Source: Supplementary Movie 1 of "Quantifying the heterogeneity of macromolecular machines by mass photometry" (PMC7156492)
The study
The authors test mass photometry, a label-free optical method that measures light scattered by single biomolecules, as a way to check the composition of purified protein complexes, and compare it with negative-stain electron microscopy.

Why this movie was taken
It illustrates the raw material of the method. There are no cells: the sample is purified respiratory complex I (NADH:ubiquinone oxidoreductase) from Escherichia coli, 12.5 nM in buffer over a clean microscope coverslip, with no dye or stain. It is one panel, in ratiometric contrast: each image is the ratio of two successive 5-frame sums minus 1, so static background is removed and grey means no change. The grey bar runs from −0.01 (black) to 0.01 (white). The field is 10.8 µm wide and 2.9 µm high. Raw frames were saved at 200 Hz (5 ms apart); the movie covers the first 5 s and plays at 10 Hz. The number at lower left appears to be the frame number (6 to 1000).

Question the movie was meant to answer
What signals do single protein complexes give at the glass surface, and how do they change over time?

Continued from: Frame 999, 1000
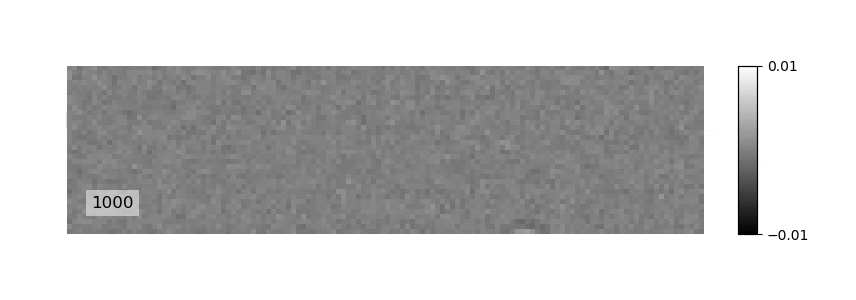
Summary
Purified complex I diffuses through buffer and sticks to bare glass one particle at a time, about 100 landings per second in this field. Each landing adds scattering material, so it appears as a dark, ringed spot while it differs between the two 25 ms windows. The bound molecule then probably stays and cancels out as background.

Landings are under way by 0.03 s (clock 6), and by 0.58 s (clock 116) a fresh set occupies new sites. The right-hand trio near 1.05–1.1 s (clocks 208–222) appears one by one and fades in the same order, showing separate arrivals. Landing density swings widely: a peak of nine strong spots at 1.52 s (clock 304), one clear spot 50 ms later, and none clear at 5 s (clock 1000). These swings are close to what random arrival gives, and no gap in the main field exceeds about 70 ms. Beneath them lies a modest decline, from about 125 landings in the first second to about 80 in the last, with bursts as late as 4.8 s (clock 962).

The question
The movie answers this clearly for the form and timing of the signal, but only partly for identity and mass. A single landing gives a dark centre with pale interference rings that strengthens, peaks and fades at one site within roughly 50 ms. Clocks 192–200 and 944–954 show nearly the whole course, and 202–214 and 174–182 repeat it. Among some 500 landings away from the field edges, no site turns pale-centred as a departure should, so attachment is stable on this time scale. Bright crescents at the edges (clocks 24–32 and 988–994) enclose dark centres and are probably rings of landings outside.

Spot strength depends on timing and mass. Most landings clip at their peak, but their unclipped rise, fall and rings show that about 70% share a similar contrast, near 0.019, mostly in one narrow group. That fits one dominant species, presumably intact complex I, though nothing here calibrates contrast to mass or proves identity.

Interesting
Lighter particles: roughly a fifth of landings form a distinct group at about 40% of the main contrast (for example clocks 102–114 and 168–182). I am confident that this group exists. It could be one arm of the complex on its own, which is a guess, or detergent or lipid particles. In other preparations of E. coli complex I, the peripheral arm comes off and empty lipid discs appear in mass photometry [PMC8357420]. Calibrated mass histograms, buffer-only controls and native gels would test this.

Heavier particles: about one landing in twelve exceeds the main group, and many make one clean step to about twice its contrast (clocks 154, 180, 270), as dimers would; others reach about three times. A few are instead two landings in succession (clock 250). One near the right edge (clocks 90–100) is far stronger still, perhaps an aggregate or a lipid or detergent particle. Comparing samples before and after size-exclusion chromatography, with negative-stain imaging, would help.

Movement after binding: faint pale-dark pairs (clocks 128, 178, 234, 328, 720 and 850) fit shifts of roughly 10–25 nm, and all but the first lie at or near sites where a particle had landed earlier. They stand clear of the noise, so I am fairly confident something bound moved slightly, but not how; an L-shaped molecule might re-settle after attaching by one arm. Tracking every raw frame against a fixed early reference, on differently treated glass, would separate shifting from release and rebinding.

